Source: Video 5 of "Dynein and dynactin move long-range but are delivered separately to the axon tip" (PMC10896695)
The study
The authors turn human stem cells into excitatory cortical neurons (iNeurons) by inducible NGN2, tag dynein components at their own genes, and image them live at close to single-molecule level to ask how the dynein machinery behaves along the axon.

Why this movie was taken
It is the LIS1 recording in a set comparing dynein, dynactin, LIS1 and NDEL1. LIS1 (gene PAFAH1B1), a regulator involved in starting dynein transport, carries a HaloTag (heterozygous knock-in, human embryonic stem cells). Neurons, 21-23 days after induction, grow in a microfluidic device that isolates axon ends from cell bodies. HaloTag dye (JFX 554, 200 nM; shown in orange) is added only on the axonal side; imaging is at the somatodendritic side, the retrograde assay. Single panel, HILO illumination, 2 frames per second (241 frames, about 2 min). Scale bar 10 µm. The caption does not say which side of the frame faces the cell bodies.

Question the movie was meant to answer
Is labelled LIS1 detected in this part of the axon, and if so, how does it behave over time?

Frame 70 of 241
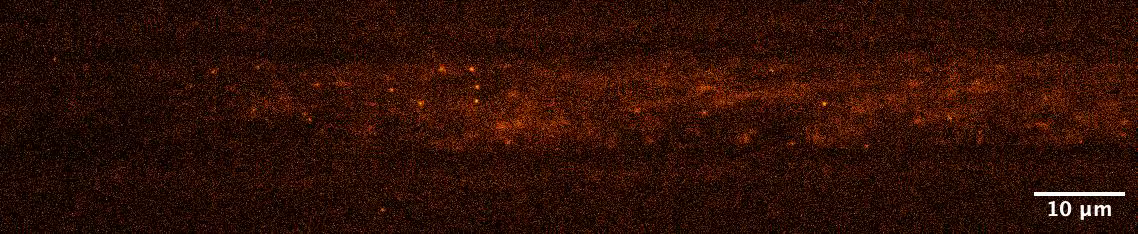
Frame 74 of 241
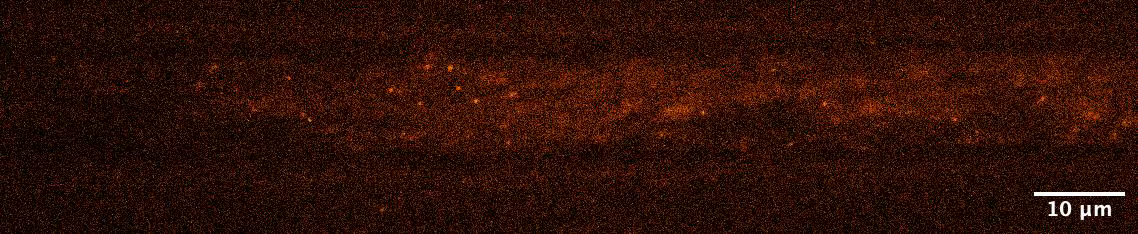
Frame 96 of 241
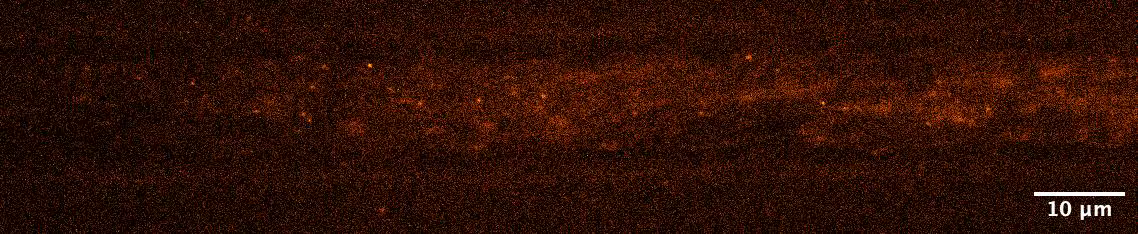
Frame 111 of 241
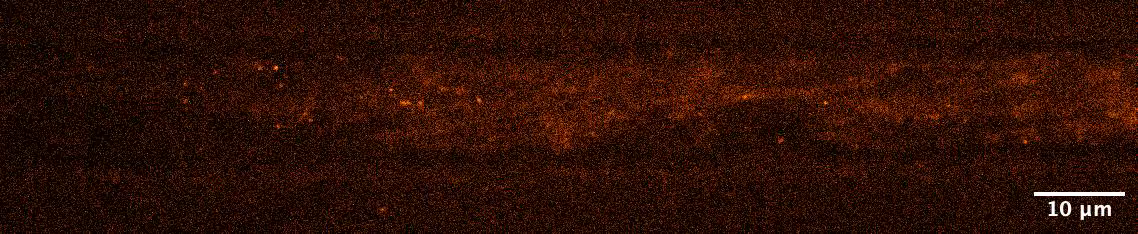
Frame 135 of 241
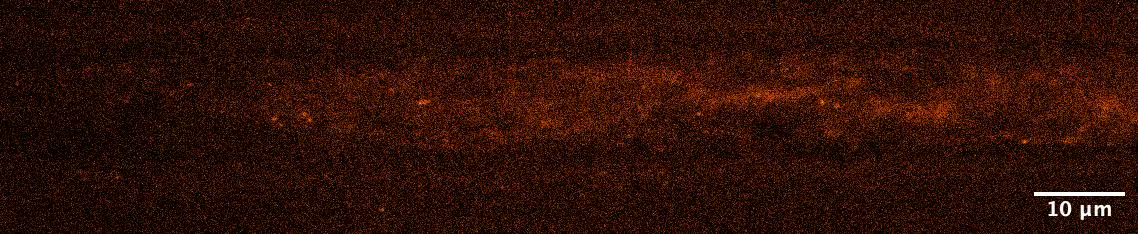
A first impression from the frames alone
Held LIS1 sites behave like stations: companions come and go within 1-2 µm of the same spots. The held somaward-half spot has a close companion or an elongated signal at several separate times (frames 97, 111, 131-143 and 220-231), while the spot itself keeps its place. The held distal-half spot had a close partner early on and has another in frames 172-193. The notes also report a runner leaving the bright patch (frame 59), a mover leaving a held spot after a pause (frames 143-173) and a faint mover merging with a fixed spot (by frame 225). Taken together, the same few places may both catch and release LIS1, as a local obstacle, a microtubule end, a docked organelle or a handover point would. The notes describe each event singly. Chance overlap of traffic on parallel axons is the main alternative.

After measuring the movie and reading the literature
Held LIS1 spots do not act as stations
Fixed spots of the dynein helper LIS1 in a bundle of human axons do sometimes gain a neighbour, but in this movie neighbours and stops were no more common there than at nearby control positions, although two of the spots had visitors that really did stop beside them.

First, what cannot be tested: there is no marker for microtubule ends, organelles or individual axons, so cause and catch-and-release stay open. The tests that could be run came out against general stations.

LIS1 helps dynein start moving. Places that repeatedly caught and released it would be candidate hand-over points. The first reader saw neighbours come and go at two held spots and a bright patch.

The single events are mostly there. At the distal site (825,103) a mover ran in, stopped ~0.9 µm short in frames 12-17 and was gone at 18; a second partner hovered at the same point in 173-194. A runner left the bright patch at 59-64. I also found a mover that stopped beside the held spot 303,114 by frame ~17 and seems to have stayed.

The somaward site is different. The spot appears at frame 37 and stays within ~20 nm. Its companions are an elongation, a one-frame peak, hopping peaks and one fixed spot; no mover stopped there.

Stations predict an excess over control positions. Over 14 held sites I counted 13 companion episodes against 13.2 expected (P=0.54), in a test that one extra episode per site would have tripped (P=0.004). Short-lived visitors numbered 6 against 11.4, at 4 of 14 sites, with weak power. Stops of moving spots first looked raised, 10 against 3.9 (P=0.042). Most of that was one pair of adjacent held spots counting each other; without it, 3 of 59 stops lay near a held site, 2.9 expected (P=0.50), though this also removes the real arrival beside 303,114. One mover passed a fixed spot without stopping. NDEL1 V6 and LIS1 V7 show no excess, V6 with poor power.

Against my reading: distal occupancy P=0.03 at one threshold and 0.13 at the other, and a raw revisit excess in four movies. In this movie 6 pairs with a mobile visitor against about 2 (P 0.01-0.03) fall to 1 when the site must go dark in between, a conservative filter. A local stopping place at one or two sites therefore remains possible, on three events.

The source's Fig. 4A kymograph appears to come from this movie and shows the held lines without comment. Its pause analysis pools spots travelling over 10 µm. Figs S3 and 5 add no station analysis. The nearest paper, PMC7873188, reports vesicles pausing at fixed microtubule ends.

Conclusion: events partly confirmed, general station claim not supported. Dual-colour imaging with EB3 and organelle markers, over many traversals, would settle the remaining sites.

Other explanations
1. A real stopping place at one or two sites (distal 825, and 303/309): bend, crossing, microtubule end or docked organelle; about 15-20%. For: two stops at 833,105 ~80 s apart; an arrival beside 303,114; a bright strand bends near x 815-835. Against: sites picked after the fact from 14; distal episode count is ordinary (3, rank 0.62; visitors P=0.54, stops P=0.19); no marker.

2. General catch-and-release stations, about 3%. For: raw revisit test 12 pairs vs 2.3. Against: 10 of 14 sites had no short-lived visitor and 11 of 14 no stop of a mover, even in the uncorrected count; several revisit pairs are one dim spot flickering through threshold (938,116; 513,93); of 6 pairs with a mobile visitor only 1 has a site clearly dark in the gap (P 0.87-0.94). That filter is conservative and drops the 833 pair (gap score 0.09, perhaps contaminated by the neighbouring held spot).

3. Blinking or bleaching of one molecule read as arrival and departure. Plausible for 1024,141 (off about frame 156, back at 168, same pixel) and for the sudden loss at frame 18; does not explain the inward runs.

4. Merging into the held spot. No brightness gain at frame 18; undecided at 195-204.

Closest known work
Nearest: PMC7873188 (opened). Synaptic vesicle precursors in C. elegans axons pause at fixed locations taken as microtubule ends; some hold stalled vesicles for the whole recording, and the authors set these aside because a stalled vesicle might itself hold movers. Same: stopping places and the held-cargo confounder. Differs: organelles in worm axons with many traversals per site. Left as new: at most that LIS1 spots stopped beside two long-held LIS1 spots (3 events), cause unknown.

PMC10896695 (source, opened): same movie and kymograph, no site analysis.
PMC6823667 (review, opened): stationary organelles and actin-rich sites stall passing cargo (cites Che 2016 and Sood 2018, not opened). No LIS1 stations in the passages read.
PMC10645962 (opened): traffic jams at cytoskeletal intersections in COS-7 cells.
PMC11420169 (opened): pauses and reversals of single endogenous dynein in axons; no fixed stations in the passages read.

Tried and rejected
- Occupancy test: significant mainly for permanent close pairs (303/309, 816/825).
- Pause enrichment: not significant, low power.
- Short-lived visitor test: no excess, weak power.
- Stops-of-movers test: P=0.042, traced mainly to held spots counted as each other's visitors; P=0.50 after removing them. That removal also drops one real arrival.
- Revisit test: raw excess in four movies. In V5 it stays at P 0.01-0.03 with a mobile visitor and vanishes when the site must also be dark in between; that filter is applied to observed pairs only, so it is conservative.
- Photometry for merging: no lasting gain.
- Companions closer than ~0.44 µm (4 px) cannot be counted, so very close ones are missed.
- Tests needed but not possible here: axon identity, microtubule ends (EB3), organelle markers.
- Artefacts: no repeated or spliced frames evident (frame differences 50.9-53.5); fixed marks drift less than 1 px.

